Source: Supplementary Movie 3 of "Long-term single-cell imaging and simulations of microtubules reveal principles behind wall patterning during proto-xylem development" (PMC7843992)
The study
The authors use Arabidopsis seedlings in which the proto-xylem master regulator VND7 can be switched on with dexamethasone, so that hypocotyl epidermal cells, which normally do not become xylem, start to do so. They film cortical microtubules, measure their dynamics and use the measurements in computer simulations.

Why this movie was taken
It is one of four long recordings of single induced cells (this is Cell 2) made at high temporal resolution to follow individual microtubules. One hypocotyl cell from a dark-grown seedling is shown, imaged by spinning disc microscopy. White signal is YFP-labelled tubulin (YFP-TUA5 in the text, YFP-TUB in the movie legend). Single panel. Images were taken every 5 s in bursts of about 5 min, one burst every 30 min, so time jumps between bursts. The file has fewer frames than this scheme implies, so some may have been omitted. The printed clock (hh:mm:ss) runs from 00:00:00 to 03:04:50; zero is the start of recording, not induction (recordings typically began 6–11 h after it). Scale bar 10 µm.

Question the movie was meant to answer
Does the arrangement of cortical microtubules change over these hours, and how do individual microtubules behave in different parts of the cell cortex?

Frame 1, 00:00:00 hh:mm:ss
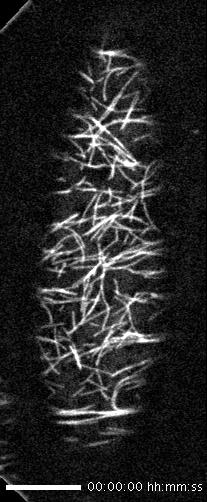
The system is the cortical microtubule array of a hypocotyl epidermal cell that VND7 is pushing toward a proto-xylem fate. The YFP-tubulin-labelled polymers lie against the plasma membrane, and because the optical section catches only this thin outer cortex, the array fades where the cell surface curves away. In other plant cells, these microtubules grow and shrink mainly at their plus ends, arise largely by branching from existing microtubules, are severed by katanin, and bundle when they meet at shallow angles. They also guide cellulose synthase, so in proto-xylem, where the array gathers into transverse bands or spirals, the wall thickens beneath the bands and stays thin in the gaps. The recording asks whether such bands emerge here, and whether microtubules behave differently in future bands and gaps.

At the start of recording, already some hours after induction, the cell has no regular banding. Its microtubules form a loose mesh of transverse, oblique and near-longitudinal polymers that cross and curve, with brighter stretches where several probably overlap or bundle. Transverse bundles near one end of the cell, and a few sparse patches between denser regions, could be early hints of bands and gaps, but one frame cannot show whether they will persist.

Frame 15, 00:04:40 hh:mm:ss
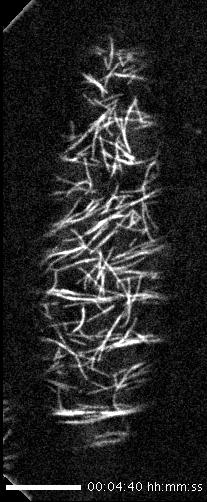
The array is turning over within minutes while some transverse bundles stay put, as expected if individual microtubules are short-lived but bundles are continually replenished. The strong transverse pair near one cell end persists throughout, as does a transverse bundle further in. Between them and mid-cell, short transverse segments on opposite flanks become joined by about 2 min into a nearly continuous bundle across the visible face, still present at the end. Plus-end growth along existing polymers, with zippering at shallow angles, could build such a bridge.

Elsewhere the mesh is less stable: the long curved microtubule beside mid-cell shortens and is lost, the mid-cell crossing is remodelled, and the small transverse bundle at the tapered end disappears late. Shrinkage, possibly aided by severing at crossovers, probably explains these losses, though drift out of the optical section could contribute at the tapered end. Oblique and longitudinal polymers still cross the spaces between bundles, so this is at most local transverse ordering, not yet a banded array.

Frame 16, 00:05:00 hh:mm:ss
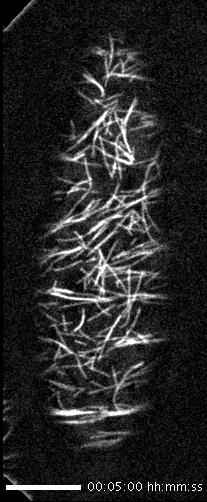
Single microtubules are being remodelled within 20 s while the transverse bundles they touch hold their places. Just above the mid-cell bundle, a longitudinal microtubule that linked it to the next oblique bundle has retracted to a short stub still attached to the transverse bundle, losing well over a micrometre. That is fast enough to be catastrophe followed by rapid shrinkage. Below the bundle, a short oblique branch has lengthened by about 1 µm and now crosses a neighbour, consistent with steady plus-end growth. A faint transverse microtubule there is reduced to a short remnant, and a small longitudinal piece has appeared across it.

A gap has also opened in a previously continuous oblique polymer. Katanin severing could cause this, but so could ordinary depolymerization of one of two overlapping microtubules.

The mid-cell bundle and the strong pair near the cell end persist, probably because several overlapping polymers buffer the loss of any one. Gains and losses both occur in the spaces between bundles, so those spaces are not yet clearing.

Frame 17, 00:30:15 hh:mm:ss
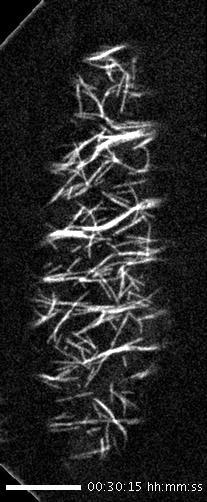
The array has coarsened over the 25 min between bursts. Neighbouring microtubules appear to have been gathered into fewer, thicker transverse-to-oblique bundles. Above mid-cell, several loose parallel oblique strands have given way to one bright, sinuous bundle spanning the visible face. Nearer the upper cell end, a strong bundle now crosses where a tangle of longitudinal and oblique polymers stood. Zippering at shallow angles, with selective loss of steeply crossing microtubules, could produce this, but the intermediate steps were not recorded.

The mid-cell transverse bundle remains in roughly the same place, though its constituent polymers have probably been replaced. The spaces beside some bundles look emptier, although short oblique and near-longitudinal microtubules still link or cross them. This is clearer local banding, with irregular spacing of roughly 5–12 µm.

The bright pair near the lower end is now much thinner, so its earlier persistence over minutes did not guarantee a lasting band. Net depolymerization is likely, though a small focus change could contribute there.

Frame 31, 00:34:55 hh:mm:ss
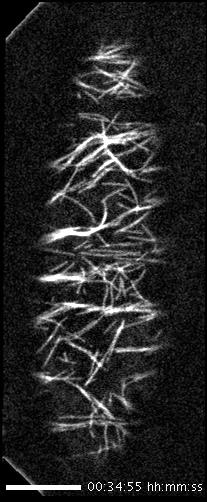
The bundles are being remodelled segment by segment, so this early banding is partly reversible. The mid-cell transverse bundle persists, while the next one up brightens along one flank and frays along the other. Just above it, fine parallel transverse microtubules accumulate within about 3 min, probably by plus-end growth and branching at shallow angles. This fills a space between bundles without yet forming a thick band.

Below mid-cell, the oblique bundle loses its central and far-flank portions, leaving a short transverse remnant. Two steep, nearly parallel microtubules lengthen there, and later only one bright strand remains. They may have zippered together, or one may have depolymerized. Steep growth can therefore still compete with transverse order.

Microtubules already bridge the mid-cell bundle and its upper neighbour on one flank at the start, and others span the same space on the opposite flank within about a minute. Most on that second flank are gone by the end, while the first stays crowded. Near the upper end, loss of a curved link opens a clear gap. The sinuous bundle also thins on one side, so its coarsening at 30 min was not a stable, full-width band.

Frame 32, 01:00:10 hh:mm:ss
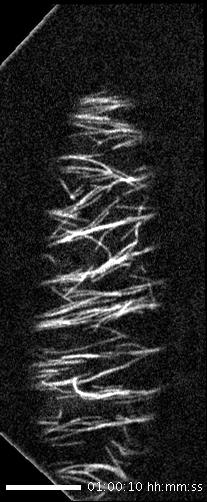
The array has become more transverse and better separated into bands over the 25 unrecorded minutes, mainly through loss of steep microtubules from the spaces between bundles. The array has shifted about 6 µm along the frame, so I match bundles by their order and spacing. On that reading, the one-sided bundle above mid-cell now spans the visible face as several nearly parallel strands. The crowded space between it and the mid-cell bundle has largely cleared, while the mid-cell bundle itself has thinned and splayed. Shallow-angle zippering with selective loss of crossing polymers, perhaps by severing, could explain this.

The tangle at the upper end is now mostly parallel transverse strands, and below it loose oblique strands have given way to one straight, bright bundle. Order is still uneven: oblique and steep microtubules link the upper bundles, and a sharply hooked bundle lies below mid-cell. The sinuous bundle probably persists across the face, though less bright on one flank, so it was more durable than its earlier thinning suggested.

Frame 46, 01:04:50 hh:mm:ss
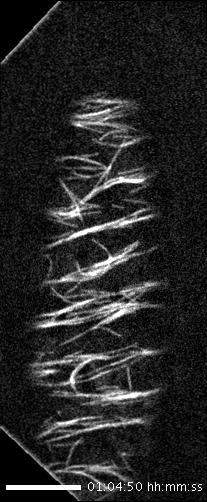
The bands mostly hold while the spaces between them turn over, so a band outlasts the microtubules that leave it. The hooked bundle shows this best. Its free end lengthens by about 4 µm in 3 min and curves into the mid-cell bundle, and its base separates from the lower bundle at about 2 min. Growth at one end with loss or severing at the other probably switched it from one band to the other, though sliding is possible.

Above the mid-cell bundle, the long oblique microtubule breaks up within 2 min. Another extends into the gap from the multi-stranded bundle, and a third appears and is gone within about 2 min. Below, a steep microtubule gains about 2 µm in 40 s, consistent with plus-end growth.

Steep and oblique links beside the straight bundle largely disappear, leaving it better isolated. Nearer the upper end, however, new steep polymers cross between bands, so gap clearing remains local and reversible.

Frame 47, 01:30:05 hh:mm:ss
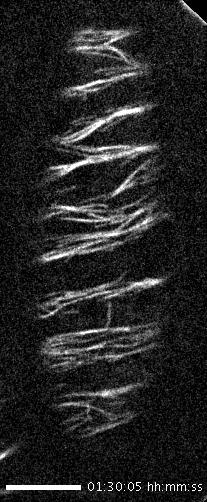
The cell has moved further toward a banded array during the 25 unrecorded minutes, mainly because microtubules have been lost from the gaps while transverse bundles survived. After allowing for a shift of about 9 µm along the frame, I match bands by order and spacing. The hook that joined the mid-cell bundle is gone, leaving that band as a few nearly parallel strands. The space above it, about 5 µm wide, is now almost empty, and a single longitudinal microtubule bridges the gap below. Most steep links near the upper end have also gone. Depolymerization or severing without matching regrowth in the gaps would explain this.

Bands are not fixed, though. The sinuous bundle has probably loosened, leaving an oblique segment on one flank and transverse strands crowding the multi-stranded band. The two bundles below mid-cell now form one broad, splayed band. Neighbouring upper bundles converge at the flanks in a zigzag, possibly a step toward a spiral pattern.

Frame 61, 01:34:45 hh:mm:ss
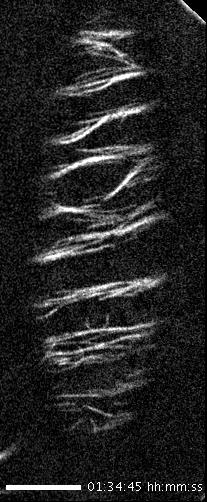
The banded layout holds for nearly 5 min while microtubules that enter the gaps fail to establish themselves, which supports selective loss there. The longitudinal microtubule below the mid-cell band keeps its length for about 2 min and briefly looks forked, then retracts from its upper end at only about 0.5 µm per min to a stub of about 1.5 µm, with a second stub beside it on the same lower band. That is slow for plus-end catastrophe and could be minus-end loss, though its polarity is unknown. Into the empty gap above, two microtubules project in turn from about the same site on the mid-cell band. The first is lost by about 1 min 20 s. The second reaches about 2.5 µm at 2 min 40 s and vanishes within 20 s, which fits catastrophe, or severing at its base.

Within bands, microtubules are regrouped. The broad, splayed band resolves into distinct parallel strands. In the crowded region above mid-cell, one transverse strand breaks up and fades while its neighbour brightens on one flank, perhaps through bundling. The sinuous bundle's oblique remnant persists, so not every misaligned bundle is quickly removed.

In the upper cell, one flank link of the zigzag dissolves, separating two bands; another remains near the end. This weakens my earlier suggestion of a developing spiral.

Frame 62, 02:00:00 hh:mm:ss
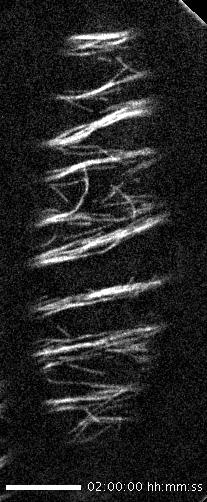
The bands have largely kept their positions through an unrecorded 25 min, lying within about 1 µm of where they stood at 01:30, which suggests the pattern is becoming established even though its microtubules have presumably been replaced many times. Spacing remains mostly about 5–7 µm. Within some bands, microtubules have packed together: the mid-cell band is brighter along its core although its total signal has hardly changed, and the multi-stranded band above it is slightly tighter. The gap between them is still empty apart from a tiny projection. Bundling, with replacement along existing polymers, would explain this.

The two stubs below mid-cell are gone, so neither established a lasting bridge. At the upper end, the converging strands have become a nearly parallel transverse band, though its lower neighbour has thinned and forks on one flank.

Clearing lags above the sinuous band. Its bright oblique remnant has gone or broken up, but a curved longitudinal microtubule now links two bands there, among fine oblique ones. Fresh strands also enter the gap near the lower end. Gaps therefore mature at different rates within one cell.

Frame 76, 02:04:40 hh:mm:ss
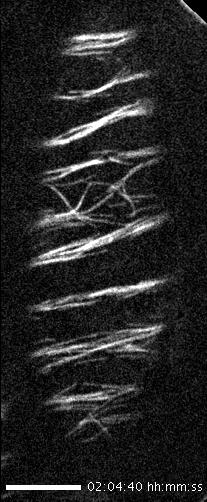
The bands keep their positions for nearly 5 min while microtubules in the gaps grow and collapse beside them. Two projections arise in turn at the same site on the mid-cell band: the first reaches about 3 µm at 1 min and is gone by 2 min, and the second lasts about a minute. On the next band, a projection of about 3 µm vanishes within 20 s, and an oblique microtubule below loses 3–4 of its roughly 5 µm in 40 s; both fit catastrophe. In the same gap, a transverse microtubule retracts at only about 0.8 µm per min, slow enough to suggest minus-end loss, though its polarity is unknown.

That band also changes its constituents: a short strand along its lower edge extends into a continuous, bright bundle across the face as the original main strand dims.

The gap above the sinuous band resists clearing. Its curved link leaves the upper band within 20 s and parts mid-length at 3 min. The detached upper piece, 1–2 µm long, is gone about 80 s later, while the lower piece regrows about 2 µm. Severing could explain this, but no crossing microtubule is visible at the break, so two overlapping microtubules may simply have parted. Fine oblique microtubules meanwhile lengthen into a lattice bridging both bands. Nearer the upper end, the fork shrinks to small, changing prongs.

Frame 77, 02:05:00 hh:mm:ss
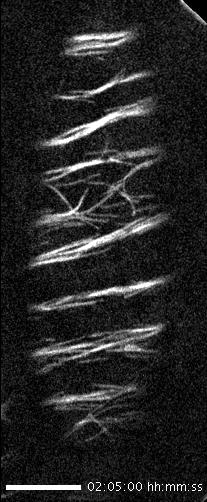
The bands hold their positions over these 20 s while single microtubules keep probing the gaps from their edges. A faint, steep microtubule 2–3 µm long now projects from the band bordering the upper side of the lattice into the previously clear gap above. Plus-end growth at several µm per min, perhaps from a new branch, could produce this, though movement into the thin optical section could also contribute. Earlier projections were lost within minutes, so this one is not yet a bridge.

Within the lattice, a shallow oblique microtubule gains roughly 1 µm, a normal growth rate, while a steep neighbour shortens by a similar amount and no longer reaches the strand above it. The lattice is therefore exchanging members rather than clearing. At its lower band, a short oblique strand now extends toward the next band. Nearer the lower end, an oblique strand arching over one flank of a band has largely gone, probably by depolymerization.

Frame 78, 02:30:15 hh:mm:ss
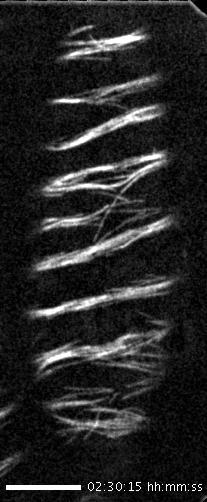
The cell keeps its band layout through another unrecorded 25 min, while the slow-clearing lattice is partly reorganized into transverse order. Its steep struts near one flank have gone, and a bright bundle now runs beneath the lattice's upper band, meeting it near both flanks to enclose a narrow lens. Zippering of oblique microtubules that met at shallow angles, plus loss of steeper ones, could produce this. Clearing is incomplete: fine obliques persist on the other flank, and a steep microtubule now reaches past the sinuous band to the multi-stranded band below.

The faint projection above the lattice is gone, so it made no lasting bridge. The gaps on either side of the mid-cell band stay almost empty.

Bands are not uniformly tightening. The next band below mid-cell frays along one flank, as does the second band from the upper end. At the lower end, crossing microtubules have become a denser, splayed transverse bundle, perhaps a late-forming band, though a focus change may contribute because microtubules beyond the cell's edge also appear.

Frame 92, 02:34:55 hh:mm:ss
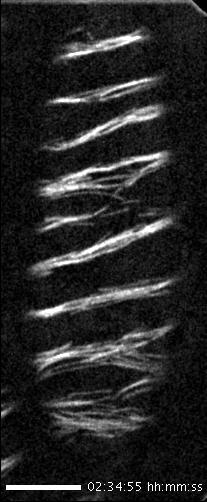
The lattice that had resisted clearing now largely breaks up, through one probable severing event and the shrinkage of other members. Its steep microtubule still spans the gap at 40 s. Its lower end then loses about 2 µm in 20 s, and by 1 min 20 s the microtubule has parted mid-length, near where it crossed the end of the sinuous band. The detached fragment, about 2 µm long, shifts roughly 1 µm away from the break as its lower end advances, perhaps by treadmilling, then shrinks and is gone by 2 min 40 s. A break at a crossover that leaves pieces on both sides fits katanin, which is thought to cut the overlying microtubule there [PMC11811878], though the cut itself falls between frames. The upper piece survives longer, bundled with its neighbours, then frays and dims. A fine oblique microtubule below first lengthens, then loses about half its length between 3 and 4 min and disappears, consistent with catastrophe.

This leaves the sinuous band crossing only part of the face. The lens above it opens at one flank, so that transverse order was not settled.

Elsewhere the bands hold. The second from the upper end becomes slightly more compact, and a brief link between it and the third is lost. The splayed bundle at the lower end loses its steep crossers.

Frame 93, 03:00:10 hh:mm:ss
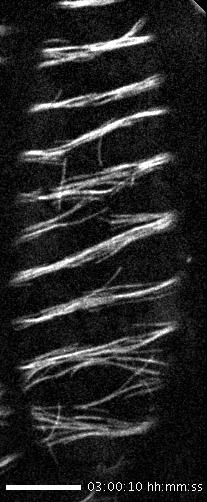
The cell keeps its main bands through another unrecorded 25 min, but the gaps are still being invaded and the weakest band is losing its independence. The sinuous band now survives as two separate parts: on one flank its oblique strands rise toward the lens band, and on the other its short transverse strands converge with the multi-stranded band. Capture by both neighbours through shallow-angle zippering, with loss of the middle, could explain this. The lens band now holds several nearly parallel strands, so its microtubules remain aligned but not tightly packed.

In the clear gap above it, two steep microtubules have appeared. One, about 4 µm long, stops just short of the lens band; the other crosses the band and ends below, so bands do not always stop or redirect microtubules that meet them steeply. Another oblique microtubule projects above the mid-cell band. Clear gaps are therefore not closed to growth.

The uppermost followed band forks, and near the lower end strands fan out and a steep crosser is present again, so tightening there was partly reversible.

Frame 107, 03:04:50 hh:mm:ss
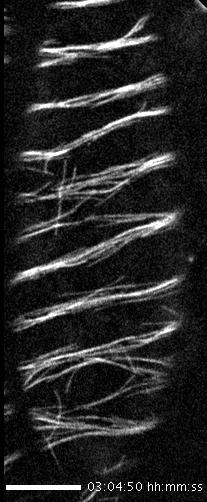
The cell ends the recording with its bands in place while individual microtubules in the gaps still turn over quickly. The steep microtubule that stopped short of the lens band shrinks from its free end, losing about 3 µm in a minute and disappearing by 2 min. This fits catastrophe. The projection above the mid-cell band is lost within 40 s.

The other steep microtubule survives. Its lower end reaches the sinuous band's oblique strands within the first minute, stalls there until about 3 min 20 s, then extends about 2 µm across them during the next minute, consistent with interrupted plus-end growth. A shorter parallel microtubule grows beside it from the lens band in the last minute.

A thin strand joins the sinuous band's two halves by 20 s, breaks, joins them again at about 2 min, breaks once more and re-forms by the end, so my suggestion of a lost middle was premature.

Over three hours, then, a loose mesh became transverse bands, probably through selective loss in gaps and replenishment within bands, with clearing still incomplete.

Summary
VND7 pushes this epidermal cell toward a proto-xylem fate, and its cortical microtubules reorganize from a loose mesh into separate transverse-to-oblique bands. At 00:00:00 polymers cross in many directions, with roughly 30% of the signal running steeper than 45°. By 00:30–00:35 some have gathered into irregular bundles, which still fray and re-form. The largest change falls between 00:35 and 01:00: steep microtubules drop to about 5% of the signal, and to about 2% by 01:30. From 01:30 the bands are mostly 5–7 µm apart and largely hold their positions, while contrast between bands and gaps keeps rising. Within bands, strands extend, dim and merge, so a band probably outlasts its individual microtubules through overlap and replenishment. In gaps, most projections and links disappear within minutes, although new ones keep arriving. One lattice between bands persists past 02:05 and largely breaks up by 02:35. At 03:04:50 the bands remain, with some gaps still crossed. Catastrophe, severing and shallow-angle zippering are plausible mechanisms, but most of the coarsening fell in unrecorded intervals. In proto-xylem, such bands guide wall thickening, which was not imaged here.

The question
The arrangement clearly changes: compare the mesh at 00:00:00 with partial bundling at 00:34:55, separated bands at 01:34:45 and the cleaner, higher-contrast pattern at 03:04:50. Another induced cell of the series starts denser and already transverse, yet also resolves into bands, so loss of steep microtubules is not the whole process.

The movie only partly answers how individual microtubules behave. In gaps, many are visibly short-lived: projections last about 1–2 min and can vanish within 20 s between 02:00 and 02:05, and a steep microtubule shrinks about 3 µm in a minute near the end. Others retract slowly, at 0.5–0.8 µm per min, and some persist or cross bands. Within bands, overlap hides most ends, so longer lifetime or lower catastrophe cannot be distinguished from faster replacement. One cell without an uninduced control also cannot attribute the change to VND7.

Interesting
First, the bands share a tilt, about 13° at 01:30 and 15° at 03:00, and the second induced cell ends with about 13° the same way. This could reflect a helical array. I am sure of the shared tilt, but the increase is too small to trust, because the image orientation may have changed. Whole-cell three-dimensional imaging with an outline marker would show whether bands join into a helix.

Second, one gap clears much later than its neighbours, and the sinuous band beside it splits and converges with the bands on either side, with a thin strand still intermittently joining its halves. Irregular spacing may be corrected by merging or eliminating a weak band. The delay is clear; correction is a guess. Tracking many cells would test whether closely spaced bands are preferentially lost.

Third, a steep microtubule apparently breaks near a crossover about 1 min after 02:30:15, and the detached piece shifts, then shrinks. A curved link also parts mid-length at about 02:03, where no crossover is visible, and its lower piece regrows. Crossovers may provide severing sites that help clear gaps, but not every break need be one. I am moderately confident of the first break, less of its cause. Imaging labelled katanin, and comparing clearing in katanin mutants, would test this.

